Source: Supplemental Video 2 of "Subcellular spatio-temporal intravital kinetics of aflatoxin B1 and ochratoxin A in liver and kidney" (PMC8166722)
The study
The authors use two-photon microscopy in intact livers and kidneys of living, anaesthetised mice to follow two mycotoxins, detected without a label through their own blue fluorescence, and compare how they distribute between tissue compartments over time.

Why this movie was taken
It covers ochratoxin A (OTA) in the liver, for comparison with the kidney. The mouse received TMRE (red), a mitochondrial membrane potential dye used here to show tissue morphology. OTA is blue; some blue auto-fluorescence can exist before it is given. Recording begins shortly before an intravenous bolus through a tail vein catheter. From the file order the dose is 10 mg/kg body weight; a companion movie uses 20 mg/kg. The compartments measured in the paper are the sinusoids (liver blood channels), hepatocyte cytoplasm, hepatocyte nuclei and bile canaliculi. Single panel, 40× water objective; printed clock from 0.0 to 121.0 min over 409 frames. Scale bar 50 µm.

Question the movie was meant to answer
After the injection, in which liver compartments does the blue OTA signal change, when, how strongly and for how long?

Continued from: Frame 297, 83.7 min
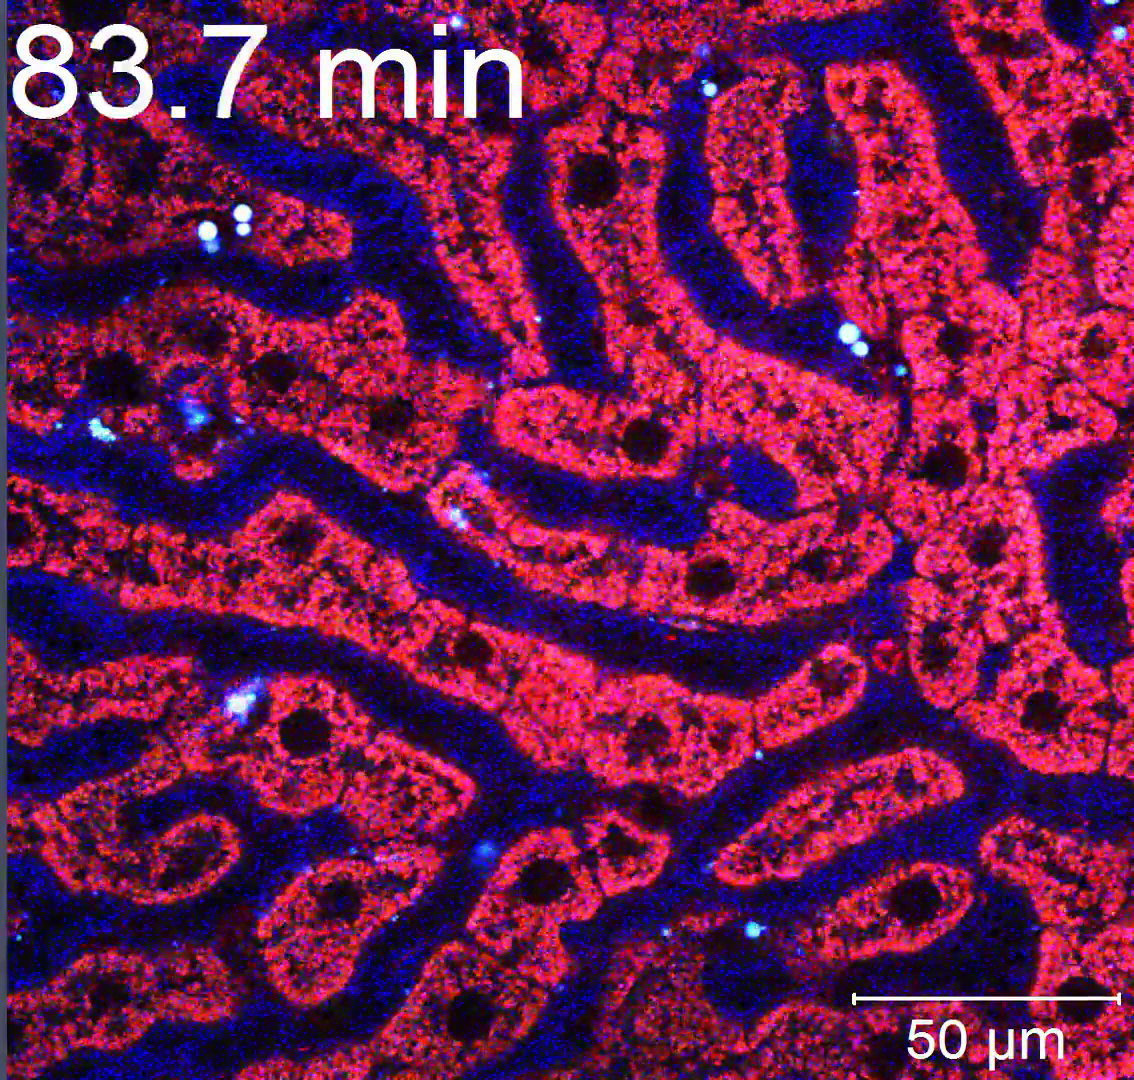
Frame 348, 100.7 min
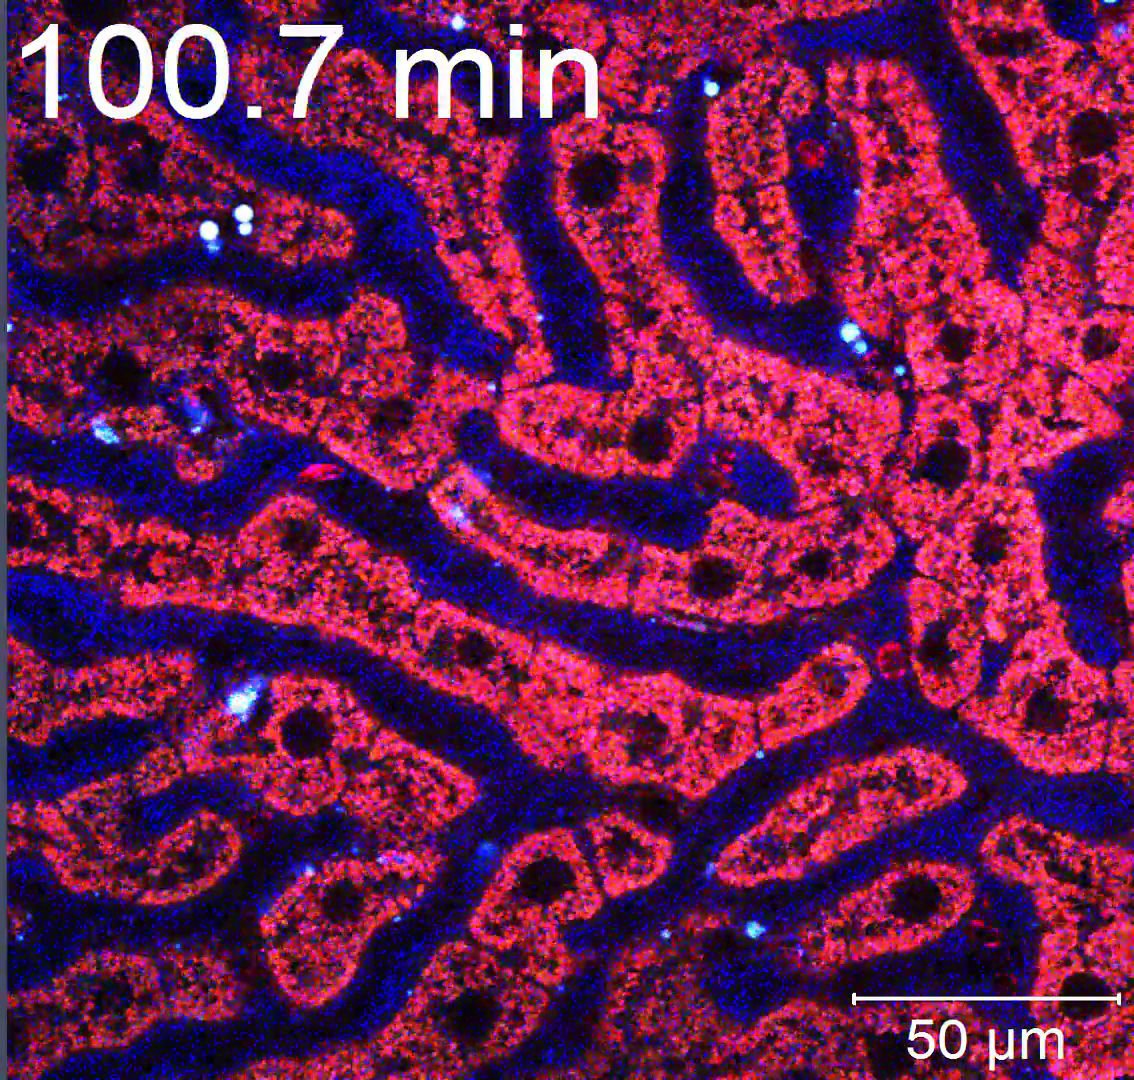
OTA holds a nearly flat plasma level past 100 minutes, the slow fall of the first hour having almost stopped. Sinusoids remain the compartment with the largest gain. One upper-left channel looks more evenly filled now, but that is within the usual flow-related variation. Hepatocyte cytoplasm has nearly returned to its autofluorescent baseline, nuclei stay dark, and the seams between cells show no bright canalicular network. Hepatocyte mitochondria retain TMRE.

The changes are again in sinusoidal cells. The third cell to use the right-central junction, present since 76.7 min, stays almost in place throughout and now shows as a TMRE-bright ring about 6 µm across, probably mitochondria around an unlabelled nucleus. Its 24 minutes of near-arrest fit an adherent leukocyte; a settled Kupffer cell is less likely because it arrived during the recording. A similar ring pauses in an upper-right sinusoid from about 96.0 to 98.0 min and is gone at 98.3; the cell there at 100.7 is a new, brief arrival. A flattened, TMRE-bright body about 7 µm long is caught in a left-central sinusoid at 100.7 min only, so it is probably passing with the flow rather than crawling.

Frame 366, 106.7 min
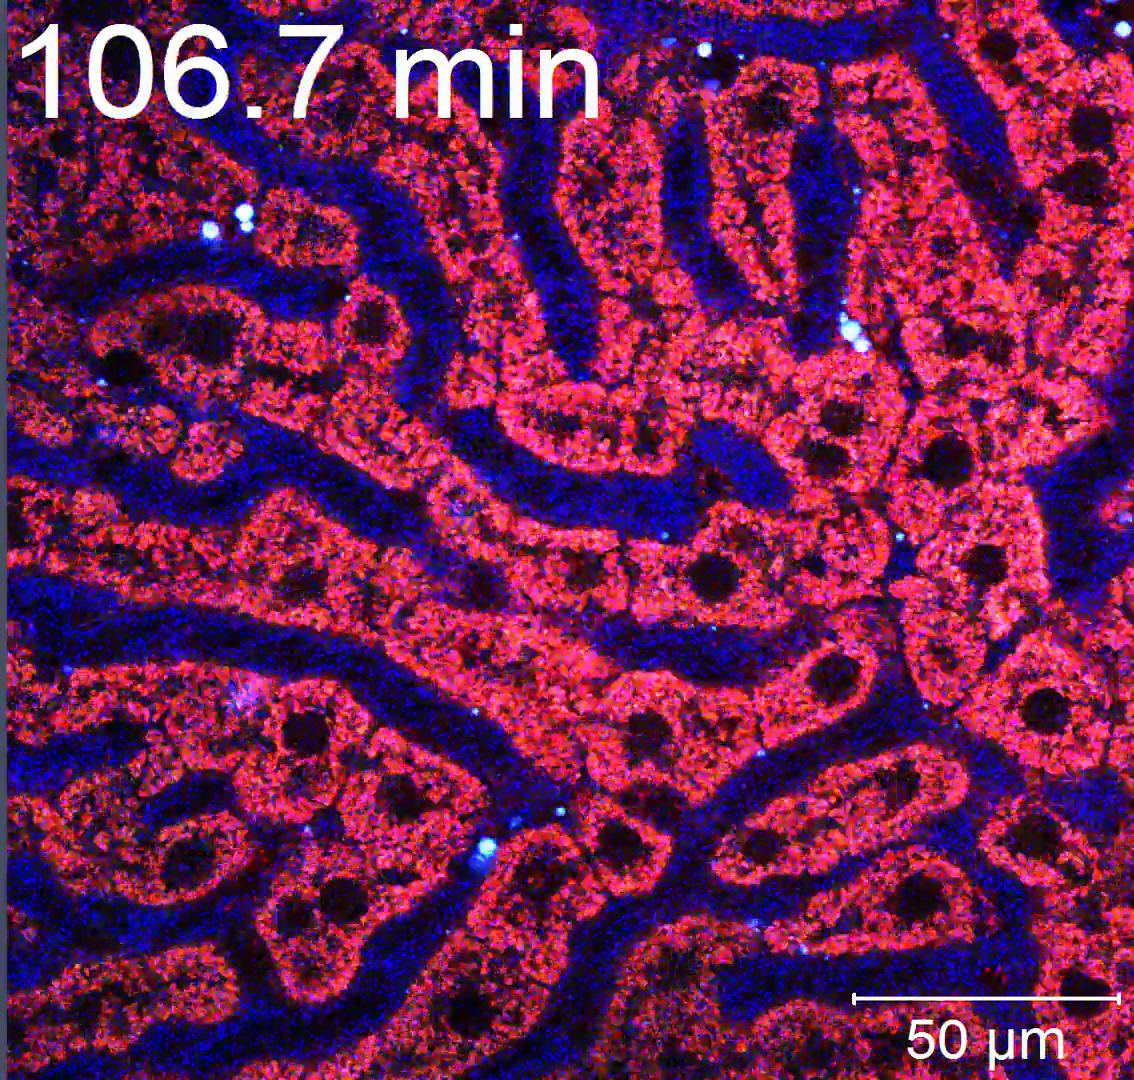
OTA stays at its late, nearly flat plasma level, with no measurable net redistribution over these six minutes. Sinusoids hold a similar OTA level until the focal plane shifts between 105.7 and 106.7 min. Some then look more evenly filled, but the new depth prevents reading that as a rise. The shift also splits the long central sinusoid again and swaps nuclei and autofluorescent droplets across the field, so the vessel has not constricted. Nuclei newly in section are as dark as the old ones, and no bright canalicular network appears, so the lack of detectable nuclear entry or biliary export holds at this depth too.

The ring-shaped cell at the right-central junction starts to move after about 102 min. It creeps some 5 µm along the wall by 105.7, in the direction the two earlier cells took, and lies still further along at 106.0. It was therefore an arrested cell that resumed crawling, probably a leukocyte. It is missing at 106.3, as the plane begins to shift, so it either left or went out of focus. The flattened body is gone by 101.0; a streak about 30 µm along the same sinusoid at 101.7 is probably another passing cell, since anything carried by flow would have left the field by then. The upper-right sinusoid is clear at 101.0 and holds a fainter visitor from 102.0 to 102.7. Hepatocyte mitochondria retain TMRE.

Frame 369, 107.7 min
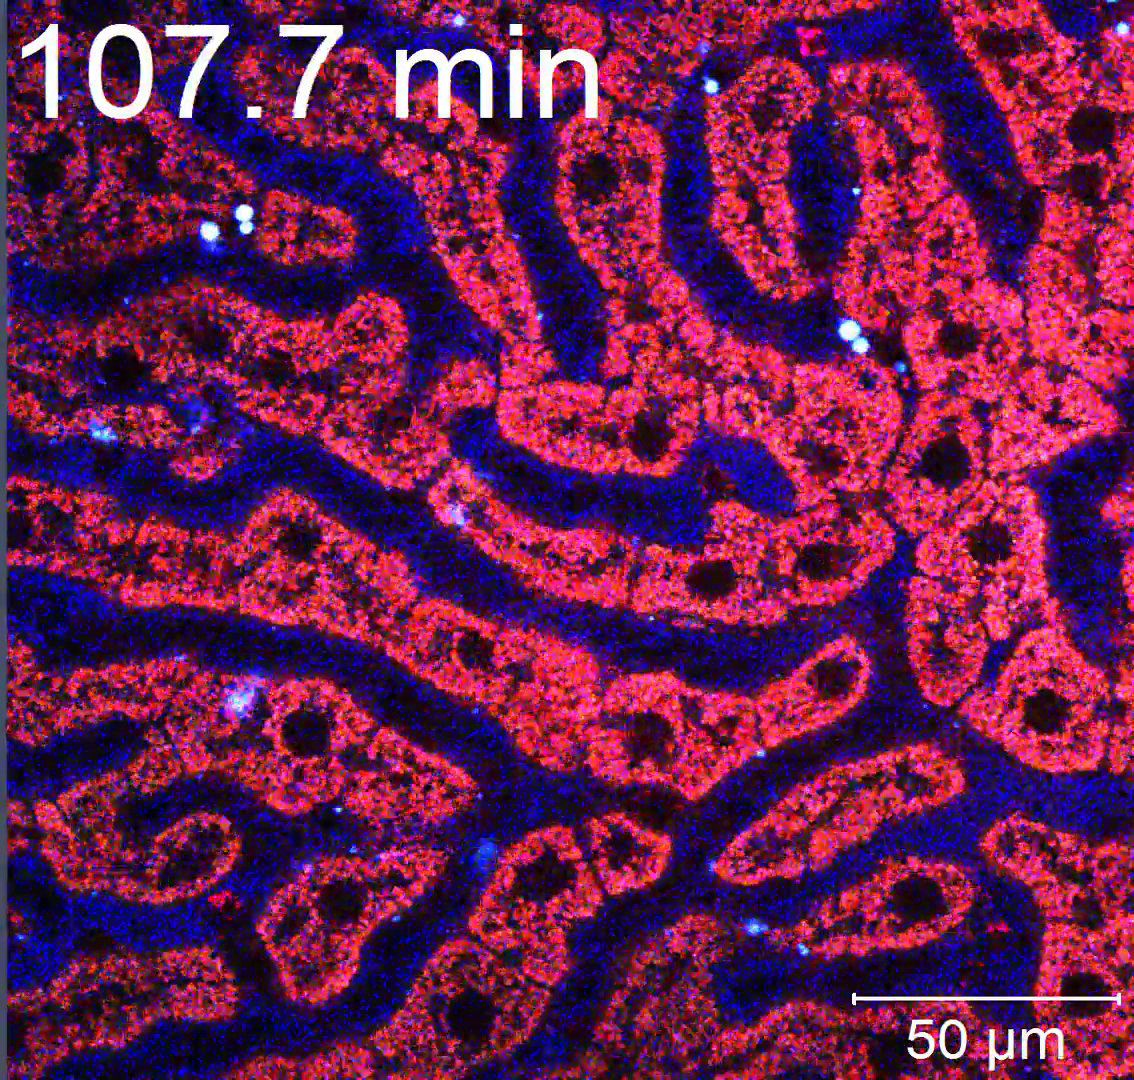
OTA stays on its plasma plateau: over this minute the sinusoids hold much the same level, with small differences in filling within flow-related variation. The fuller look of some channels at 106.7 min was therefore not the start of a rise.

The focal plane moves again between 107.0 and 107.7 min, showing how continuous the blood network is. The long central sinusoid rejoins, upper sinusoids reconnect beside the paired droplets, and the narrow gap between right-central hepatocytes opens into the sinusoid below, strengthening its reading as a branch rather than a canaliculus. Plates, nuclei and autofluorescent clusters change together, so this is not vasodilation. Newly sectioned nuclei are dark and no bright canalicular network appears, so nuclear entry and biliary export remain undetected.

A TMRE-bright body about 6 µm across appears in an upper sinusoid at 107.3 min and remains at 107.7; it is possibly a paused leukocyte or a lining cell newly in plane. Hepatocyte mitochondria retain TMRE.

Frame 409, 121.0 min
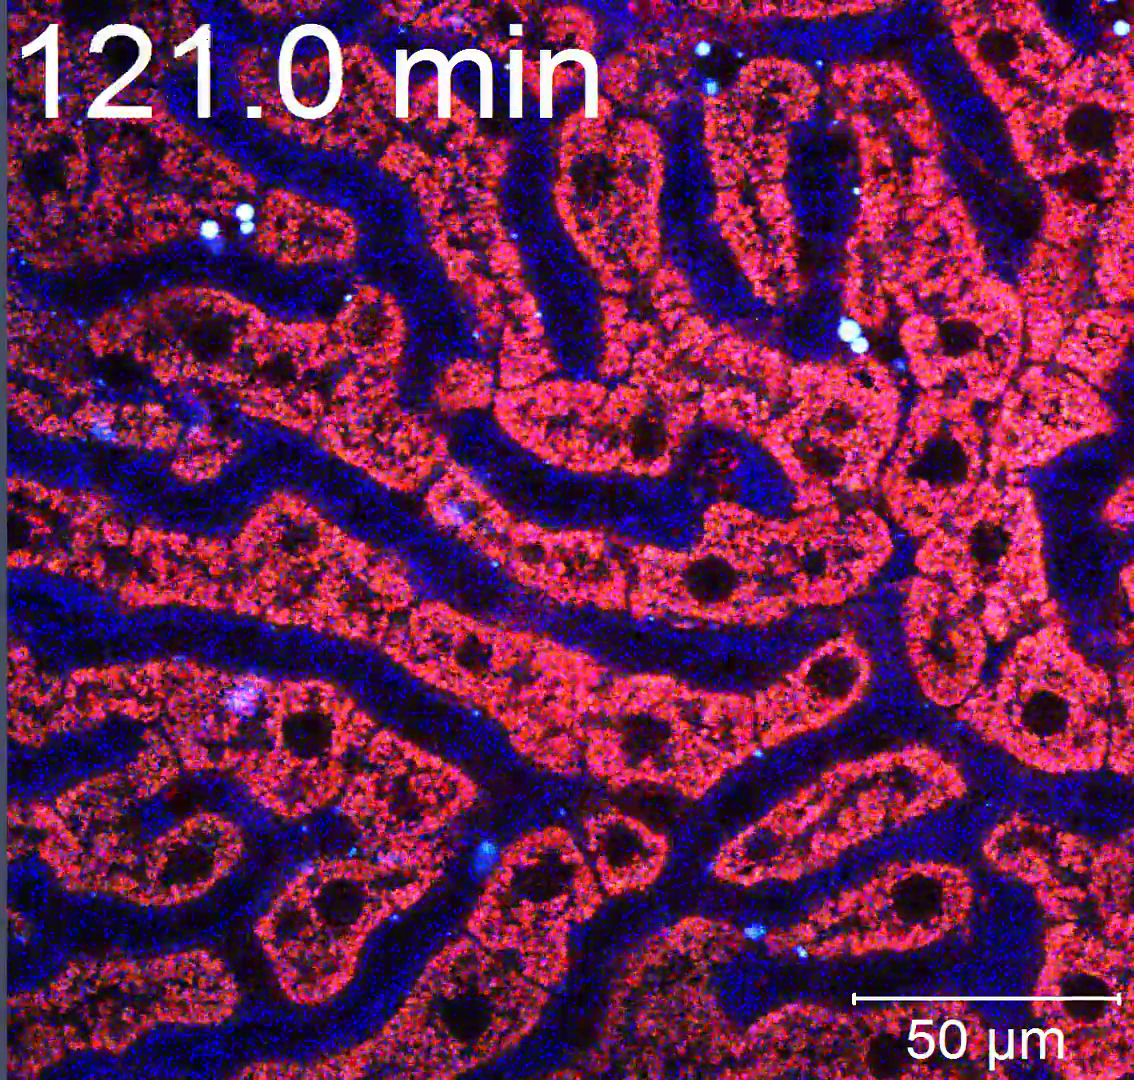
The liver ends two hours of recording with OTA still mainly in sinusoidal plasma, at a level nearly flat over the last 40 minutes. The gain over baseline remains about two thirds of the brief first peak and about four fifths of that at 9 min, so clearance is slow but not absent; slow loss of detection may account for part of it. Many sinusoids keep a brighter OTA rim around a dark core, probably plasma along the wall beside a stream of blood cells. The fast fill, the early drop, the small transient gain in hepatocyte cytoplasm and the slow decline together suggest that uptake is limited by a small albumin-free fraction. Hepatocyte cytoplasm ends close to its pre-dose level. Nuclei and cell-border seams never brighten, so nuclear entry and biliary export stay undetected, not excluded.

The autofluorescent cluster in a left-central plate brightens at 110.0–112.0 min and fades by 118.7 as nearby nuclei change in section, so it does not report OTA accumulation. A granular TMRE-bright body becomes clear from 116.7 min at the mouth of the central sinusoid's side pocket. The right-central junction stays empty, so this is not the earlier crawling cell returning. The unnamed cytoplasmic emission is now about two and a half times its baseline, while sinusoids and nuclei have gained little. Hepatocyte mitochondria retain TMRE, giving no sign of widespread depolarisation.

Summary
Hepatocyte plates exchange solutes with blood through sinusoids, but most OTA stayed on the blood side. At 0.0 min TMRE marked energised hepatocyte mitochondria, and the OTA channel showed cytoplasmic autofluorescence with nearly dark sinusoids. The bolus filled the sinusoids over a few seconds around 0.3 min and peaked at 0.4 min. By 1.1 min plasma had lost roughly a quarter of its gain, while hepatocyte cytoplasm rose to about a sixth above its baseline by 1.4 min. Plasma then held until about half an hour, drifted down to about four fifths of its 9 min gain by 84 min, and stayed nearly flat to 121.0 min. The cytoplasmic gain faded almost to baseline over the same period. A small albumin-free fraction probably limited uptake and prolonged circulation. In other work, lowering albumin sped hepatocyte uptake and biliary export of OTA, whereas wild-type mice given 5 mg/kg showed a sinusoidal peak, a fall and a plateau without detectable uptake (PMC9525345).

Nuclei stayed dark, and no canalicular network brightened along hepatocyte borders. Sinusoids that seemed to split and rejoin, and the dim frames near 7.3 min, were passing through focus. TMRE-bright cells moved through, paused or crawled in the sinusoids. Hepatocyte mitochondria retained TMRE throughout, with no clear widespread depolarisation.

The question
Largely answered for blood. Sinusoids show the strongest change: OTA signal rises nearly fivefold over background between 0.3 and 0.4 min, falls quickly by 1.1 min, then declines slowly, keeping about two thirds of its peak gain at 121.0 min. Its duration is therefore at least two hours. Slow detection loss cannot be separated from the late decline, so no half-life is given.

Cytoplasm shows a small gain that begins with arrival, peaks around 1.5 min and fades over more than an hour. It rose while plasma fell in a steady plane, which supports uptake; changing NAD(P)H could add to it. Another liver movie of the series, probably the 20 mg/kg companion, shows a much larger and longer cytoplasmic gain, so uptake probably increases with dose. Nuclei show no clear rise at any depth sampled, and neither do canaliculi. Low concentrations or poorly fluorescent metabolites could be missed, so nuclear entry and biliary export are not excluded.

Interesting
1. A TMRE-bright body sits at the mouth of an OTA-filled side pocket of the central sinusoid at 32.3, 83.7 and 121.0 min. The pocket fills evenly, whereas nearby channels often have darker cores. A resident or adherent cell may be excluding red cells, leaving slow plasma. Confidence is low to moderate, since several cells could have visited. F4/80 and Ly6G antibodies with labelled erythrocytes would test this.

2. Three TMRE-bright cells use the same path through a right-central sinusoid junction in turn: 57.0–61.0 min, 63.7–72.0 min, and 76.7–106.0 min. Each creeps in the same direction at a few µm per minute or less, and the third arrests for about 25 minutes before moving on. They are probably crawling leukocytes following a shared adhesive or chemotactic cue (moderate confidence); whether OTA matters is unknown. Vehicle-injected leukocyte reporter mice would show.

3. An emission in a channel the movie does not name rises steadily over hepatocyte cytoplasm, about two and a half times its baseline by 121.0 min, but hardly in sinusoids or nuclei. It barely changed during the rapid scanning of the first 1.5 min, so it follows elapsed time more than scan number. It also rises in other liver movies of the series. Flavin or lipofuscin fluorescence, or redistributed TMRE, could explain it (low confidence). Vehicle controls without TMRE and with spectral detection would separate these.

